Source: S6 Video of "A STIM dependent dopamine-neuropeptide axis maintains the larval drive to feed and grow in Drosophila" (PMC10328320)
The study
The authors work on Drosophila melanogaster larvae and ask what a subset of central dopaminergic neurons, marked by the driver THD'GAL4, and the ER calcium sensor STIM do in larval feeding and growth. One test is RNAi knockdown of tyrosine hydroxylase (dsTH), a dopamine-synthesising enzyme, in THD' neurons.

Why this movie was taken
It is one of the genetic controls for that knockdown. The larva is THD'/+ (driver alone, no RNAi), 82-86 h after egg laying. In this assay 1-3 staged larvae are placed in a drop of 2% yeast solution in a petri dish and filmed for 30 s on an Olympus MVX10 stereo microscope; mouth hook contractions are then counted by eye. Single panel, colour view, no fluorescent marker. The file has 101 frames; the frame interval is not stated and no clock is printed. Printed scale bar 2.0 mm.

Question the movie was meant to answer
How do the mouth hooks, and the larva as a whole, move over the recording, and how often do the mouth hooks contract?

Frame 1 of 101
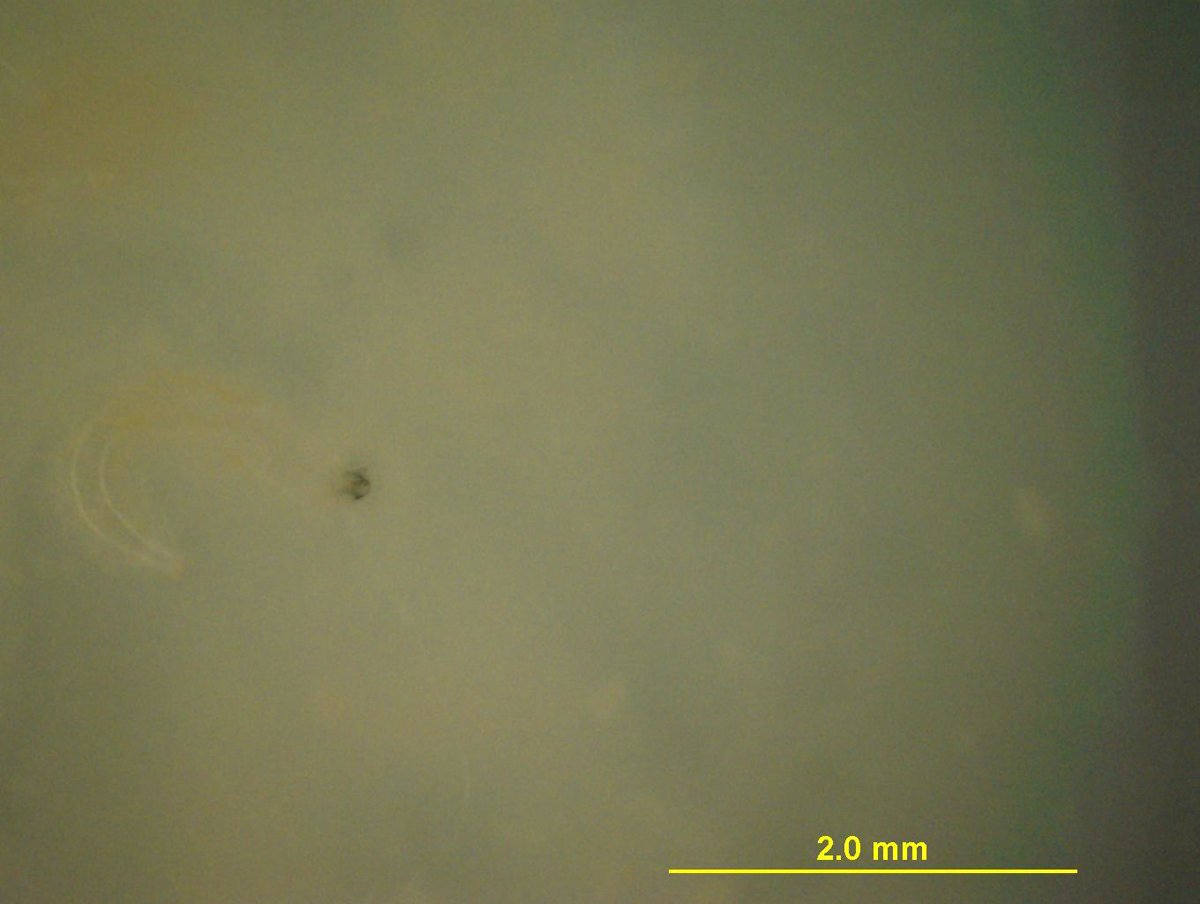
A Drosophila larva lies almost submerged in opaque yeast suspension, so only its high-contrast parts show. The hardened, pigmented feeding skeleton at the head forms a small dark forked spot: the prongs pointing back are probably its pharyngeal plates, with the mouth hooks at the front end. Behind it the body bends round in a C, faintly tinted probably by gut contents, to a tail where two bright parallel lines converge. These are most likely the air-filled dorsal tracheal trunks running to the posterior spiracles, through which a feeding larva breathes at the surface.

In larvae generally, pattern generators in the subesophageal zone drive separate motor neurons for mouth hook elevators and depressors, for muscles that tilt the head, and for pharyngeal pumping (PMC4529123). The same hooks also grip the substrate during crawling, so contraction rate reports feeding drive only when read alongside body movement. How dopamine enters is less settled: in earlier work, lowering it in older larvae left feeding normal, while lowering it in embryos changed the serotonergic gut circuit and reduced later feeding (PMC3364880). This driver-only animal carries no RNAi, and so presumably makes dopamine normally, giving the baseline against which THD' knockdown is judged.

At this moment the larva is curved, with its head bent away from the axis of its tail, a posture compatible with feeding or turning. One frame cannot show whether the hooks are cycling or at what rate.

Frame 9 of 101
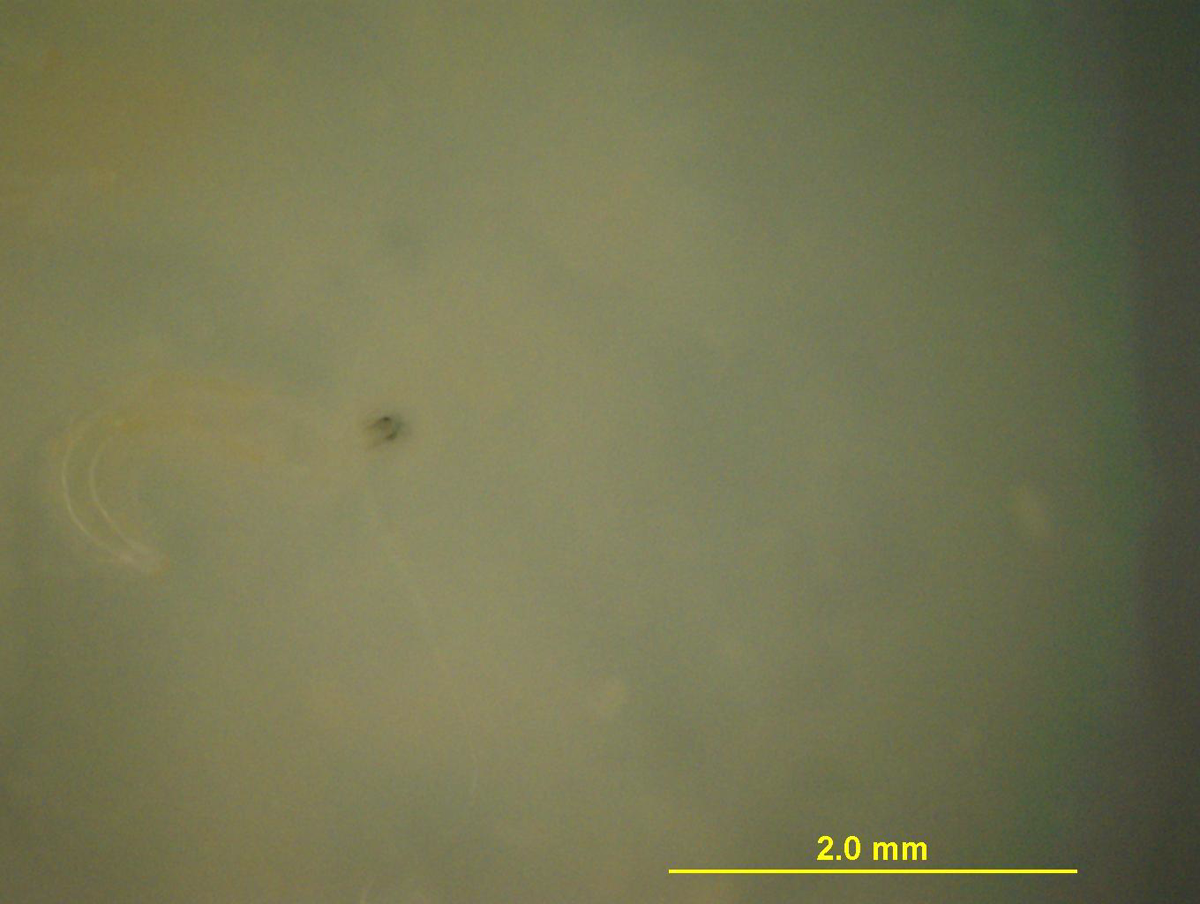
The larva is swinging its head through the food while its rear stays almost in place. The mouth hooks travel about 0.3 mm away from the tail and the C opens, but the tail end shifts only about 0.1 mm and the tracheal trunks keep their curve. Most of the bending change is therefore in the front half, probably because body-wall muscles on the inner side of the curve relax while those on the outer side shorten. No peristaltic wave or forward travel is visible, so this is a head sweep or reorientation rather than crawling; it would bring the mouth to fresh yeast.

The hooks also change outline, from a compact fork to a longer shape almost at once, then compact again and finally tilted along the new head direction. That fits extension and retraction superimposed on the sweep, although head roll or depth in the cloudy suspension could contribute. The sampling is too sparse to count contractions.

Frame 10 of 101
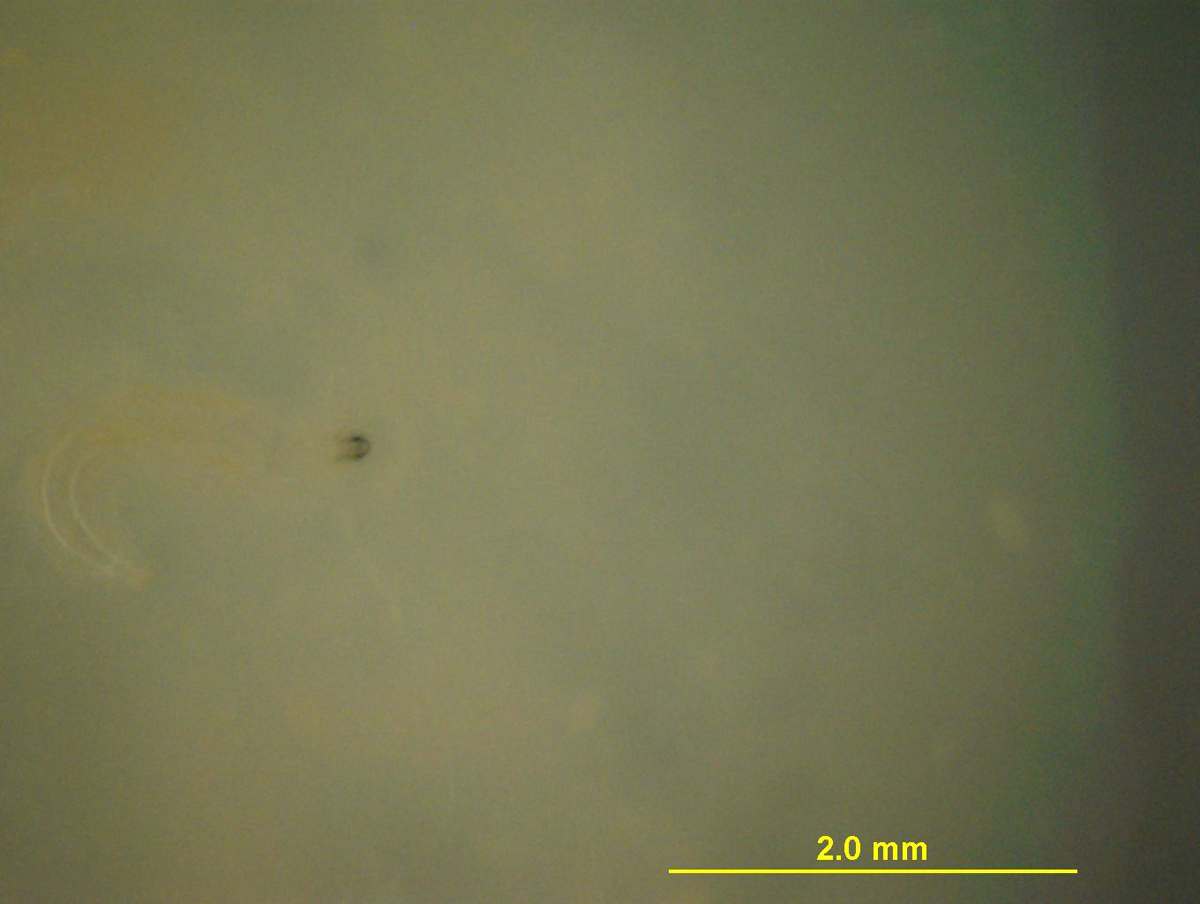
The larva holds its body posture while its mouthparts move, so the active change is now at the head. Its tracheal trunks keep the same curve, and nearly all of the apparent body displacement is shared by background particles and the dark edge of the field, so the dish or view shifted by about 0.13 mm. The larva did not crawl.

Once that shift is removed, the mouth hooks lie roughly 0.05 mm closer to the body, and their tilted, smeared outline has become a compact, rounded fork pointing along the head axis. This probably reflects hook retraction, in which head muscles draw the sclerites back and would rake yeast toward the mouth. A small head roll or a change of depth could look similar. With no advancing body wave, a feeding stroke is more likely than a locomotor one, but one change of shape is not a complete contraction cycle.

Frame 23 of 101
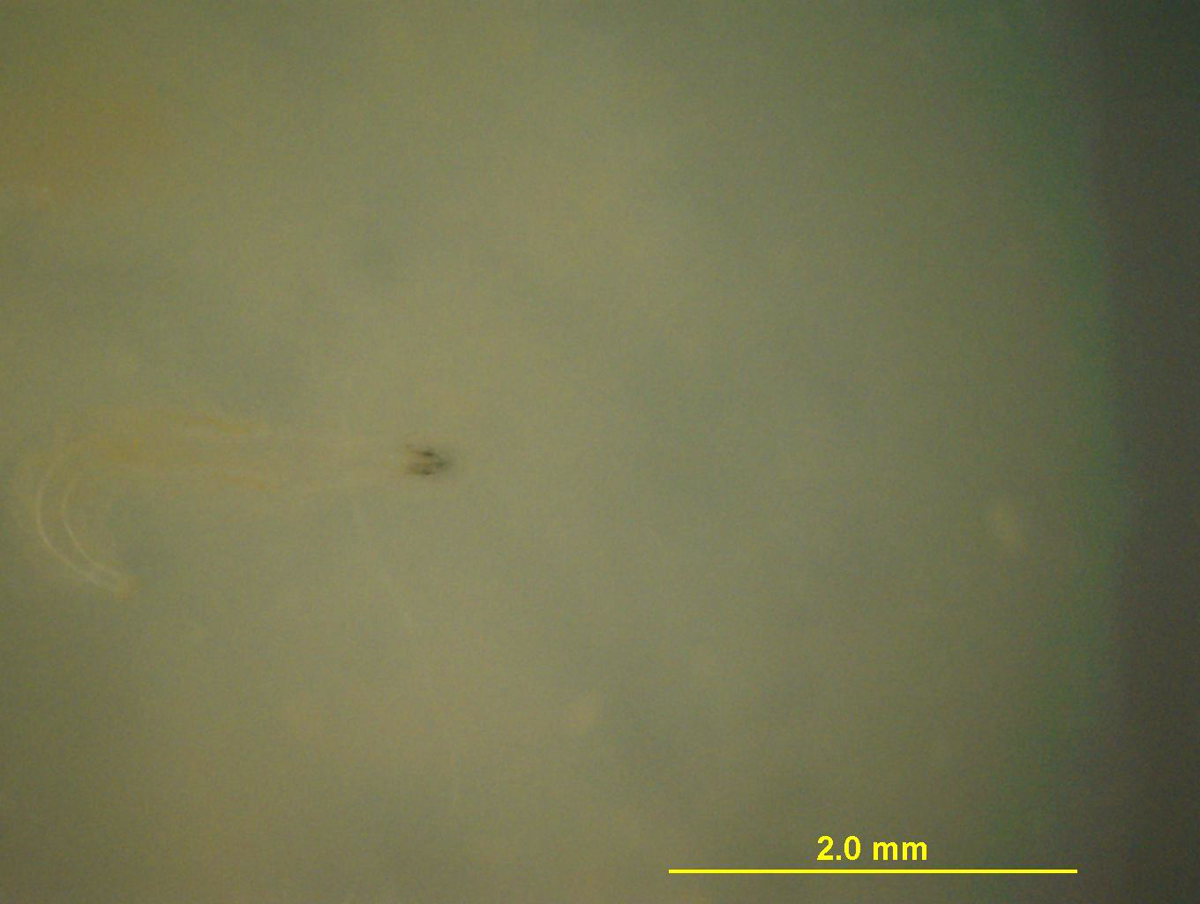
The larva now cycles its mouth hooks repeatedly while reaching forward, which strengthens the earlier reading of a single retraction. The sclerites alternate between a compact fork (about 0.17 mm long) and a longer, narrower shape (up to 0.3 mm), giving at least three extension-retraction alternations with little change in head direction, so head roll alone is a poor explanation. This is probably the rhythmic output of the feeding motor circuit, with protractor and retractor muscles acting in turn to rake yeast toward the mouth. Sampling can miss strokes, so three is a minimum and not a rate.

The hook tips end about 0.4 mm ahead relative to background particles, moving forward and partly back with each stroke. Compared between compact, retracted positions the lasting gain is nearer 0.25 mm; the rest belongs to a stroke caught in its forward phase. The front half straightens meanwhile. The tail does not follow: it shifts less than 0.1 mm backward and the tracheal trunks stay curved. The larva is therefore lengthening and uncurling its front rather than completing a crawling stride, probably as body-wall muscles relax and internal fluid pressure extends it. Hook grip on the substrate could also help, so some strokes may serve feeding and reaching together.

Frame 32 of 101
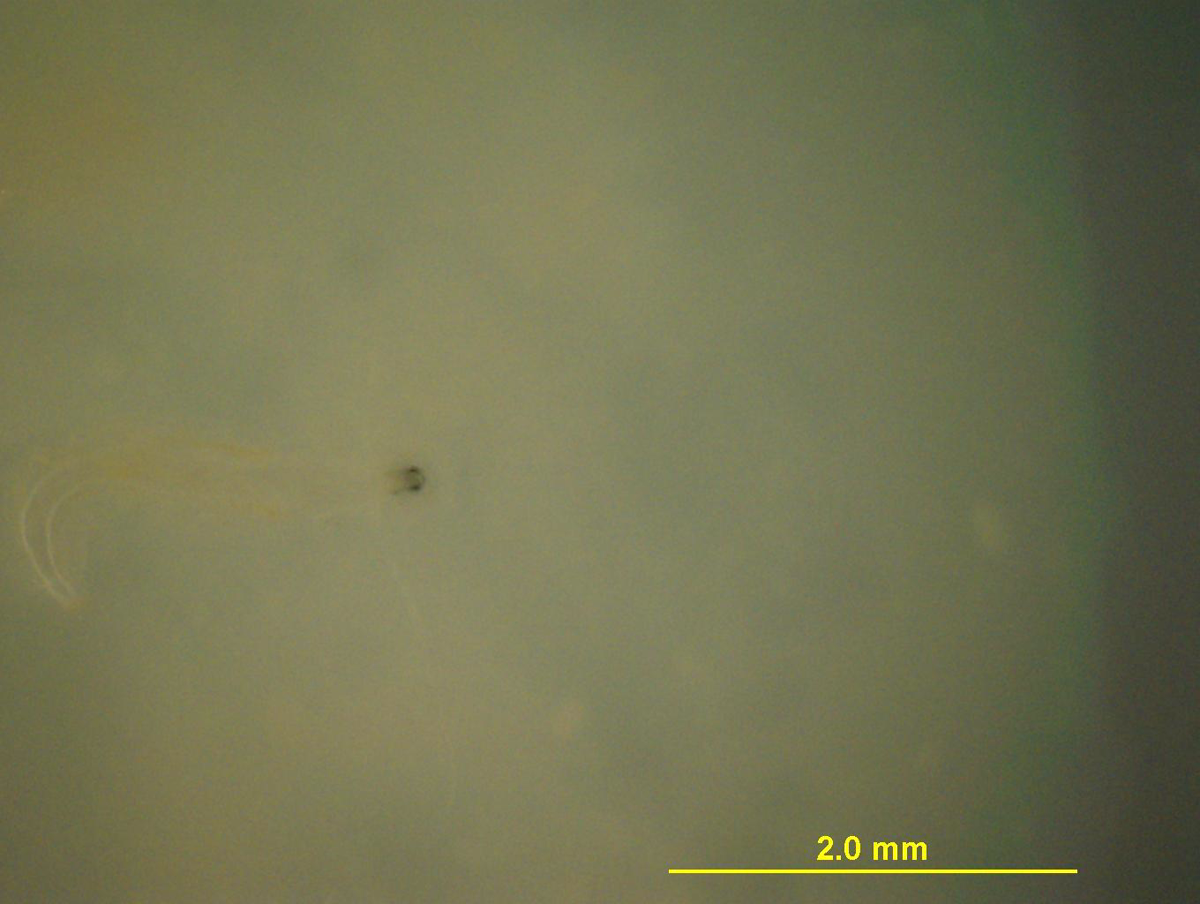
The larva keeps cycling its mouth hooks and still gains a little ground, though more slowly than in the previous interval. The sclerites go from extended to a compact, rounded fork, lengthen again, then return to compact, and their tips move back about 0.13 mm, forward 0.19 mm and back 0.11 mm relative to background particles. Compared at the same phase, the compact fork ends almost 0.1 mm farther forward, so each stroke nearly, but not completely, undoes its own advance. Shape and position change together, which supports alternating protraction and retraction, probably raking yeast. This is at least one full cycle. If the file spans the 30 s assay, frames are about 0.3 s apart, so faster strokes could be missed.

Meanwhile the rear uncurls. After the drift of the view is subtracted, the tail end swings outward about 0.2 mm, gradually, while the outermost bend of the tracheal trunks stays in place. Hind body-wall muscles on the inner side of the curve are probably relaxing. No peristaltic wave is visible, so this is a posture change, extending the earlier front-half straightening to the rear, rather than a crawling stride.

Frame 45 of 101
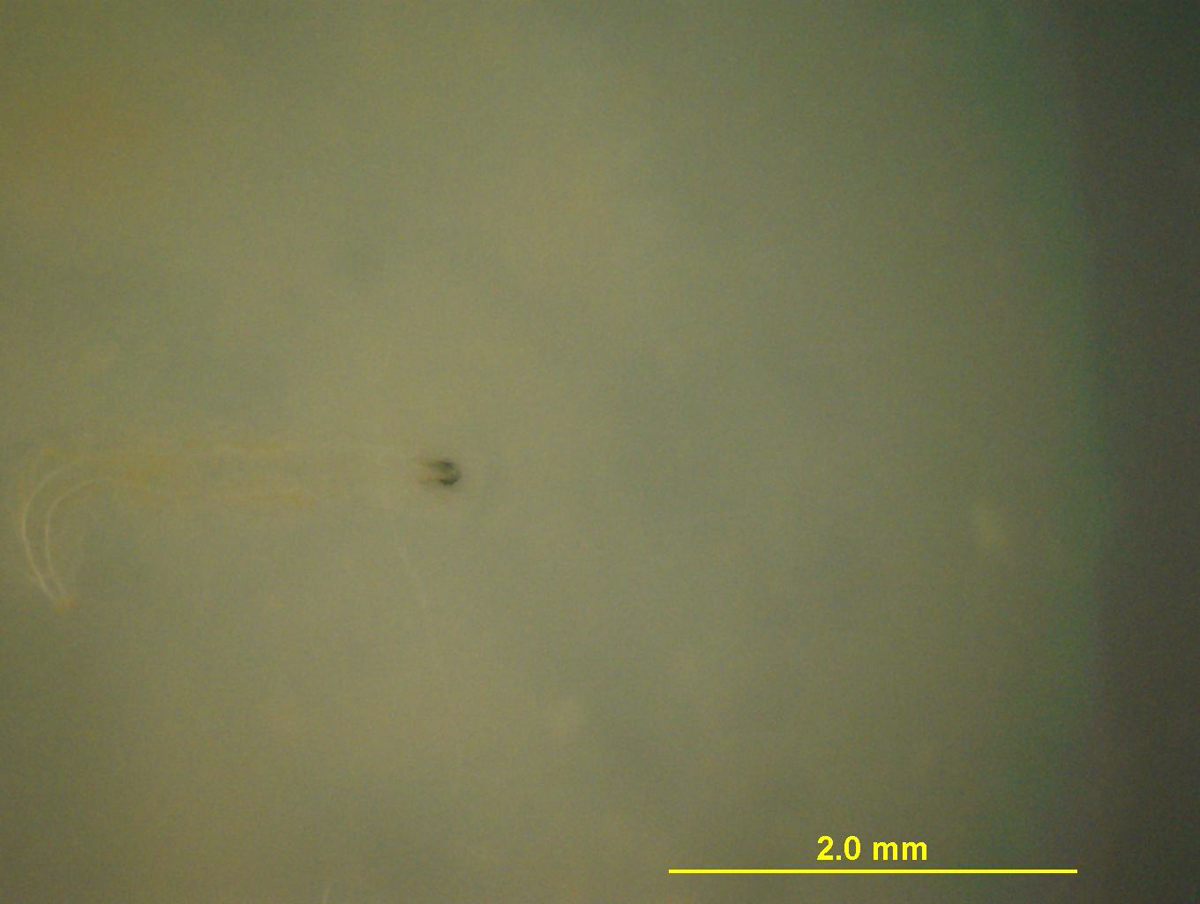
The larva goes on reaching forward, gaining ground with each mouth-hook cycle. The sclerites start as a compact, rounded fork, lengthen into a narrow Y, partly shorten and return to compact, then repeat this, giving at least two full extension-retraction cycles. The hook tips move out about 0.24 mm each time but fall back less, so successive compact positions lie roughly 0.08 mm farther forward, and the net gain is almost 0.2 mm relative to background particles. Probably the protractor and retractor muscles keep alternating while body-wall muscles let the front half lengthen between strokes; hook grip could contribute.

The tail stays within about 0.05 mm and the tracheal curve persists, so the rear uncurling has largely stalled. The anterior body straightens along the head axis without a visible peristaltic wave, which favours feeding with forward reaching over a crawling stride. The apparent spacing of six to seven frames per cycle is not a reliable rate, because faster strokes may have been missed.

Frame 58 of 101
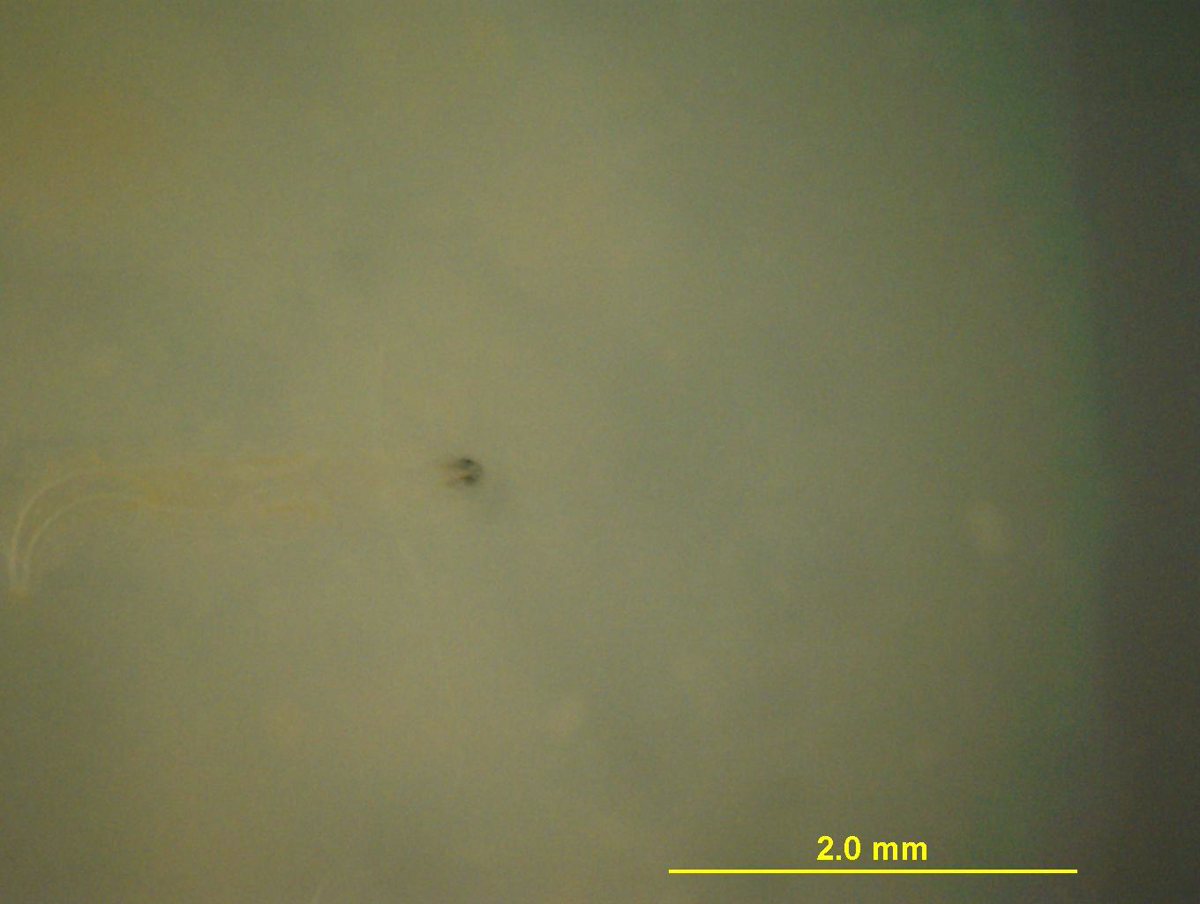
The larva keeps its feeding rhythm going, but the head almost stops gaining ground while the rear straightens. The mouth hooks pass twice more from a compact fork through a narrow Y and back, so at least two more cycles occur at roughly the earlier spacing. Strokes between samples could still be missed. Compared at the same phase, the compact fork moves forward only about 0.03 mm and the fully extended tips reach the same point twice, so each stroke gives back nearly all its advance. Strokes can therefore continue without carrying the head onward.

As the first Y shortens, the rear of the visible sclerites moves forward while the tips hold out in front; the whole fork then slips back about 0.2 mm. This could mean that the retractors sometimes draw the head up to hooks held by the substrate, rather than only raking yeast inward, although tilt could mimic it. The second stroke shows the same rear advance, more weakly.

Rear uncurling resumes after its stall: the tail swings outward by about 0.2 mm, opening the tracheal hook into a quarter-turn, and edges back slightly in the last frames. Hind muscles on the inner side of the curve are probably relaxing. The tail moves away from the head, without a visible peristaltic wave, so this is straightening, not a crawling stride.

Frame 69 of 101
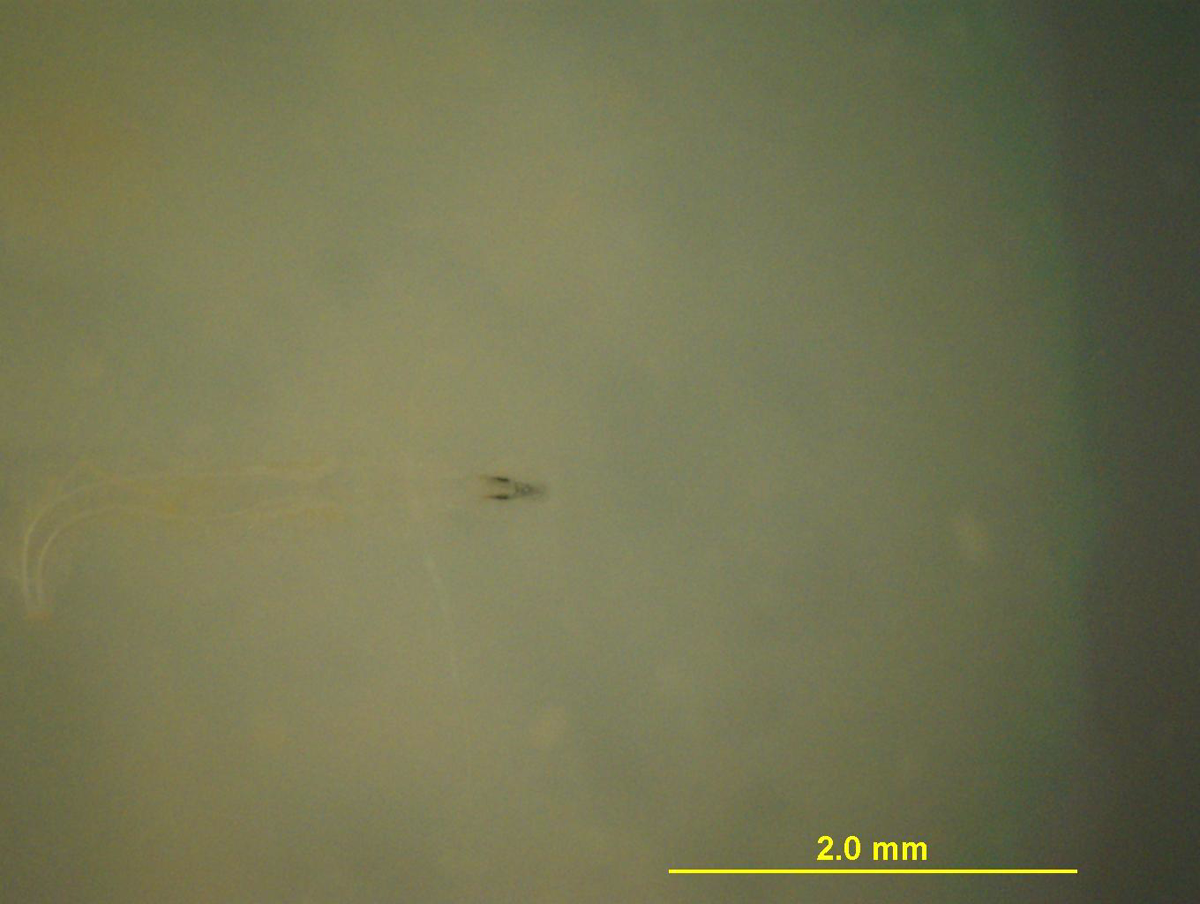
The larva now moves its rear toward its head for the first time, so there is a small forward displacement of the whole body as well as feeding. Over roughly the first half of the interval the tail and the outer bend of the tracheal trunks shift together by just over 0.1 mm relative to background particles. As this begins, the mouth hooks stay drawn back and compact for four frames, longer than in the strokes around them, and the body path shortens slightly, probably by longitudinal muscle contraction. The head then reaches forward while the rear largely holds its new place: compared at the same compact phase, the hooks advance about 0.2 mm in one stroke, the largest single-stroke gain so far. This order, rear first and head next, fits a weak crawling stride, but no peristaltic wave is resolved, and the bend at the rear persists. In published crawling the contraction also runs from rear to front, with strides of about 0.7 mm in third-instar larvae (PMC9199175), so this step is small.

The mouth hooks complete at least one more cycle, from compact fork to longer Y and back to compact, then extend again into a narrow Y. The lengthened stroke and the larger gain suggest that this stroke serves locomotion as well as raking yeast, so the hook count alone would not separate the two.

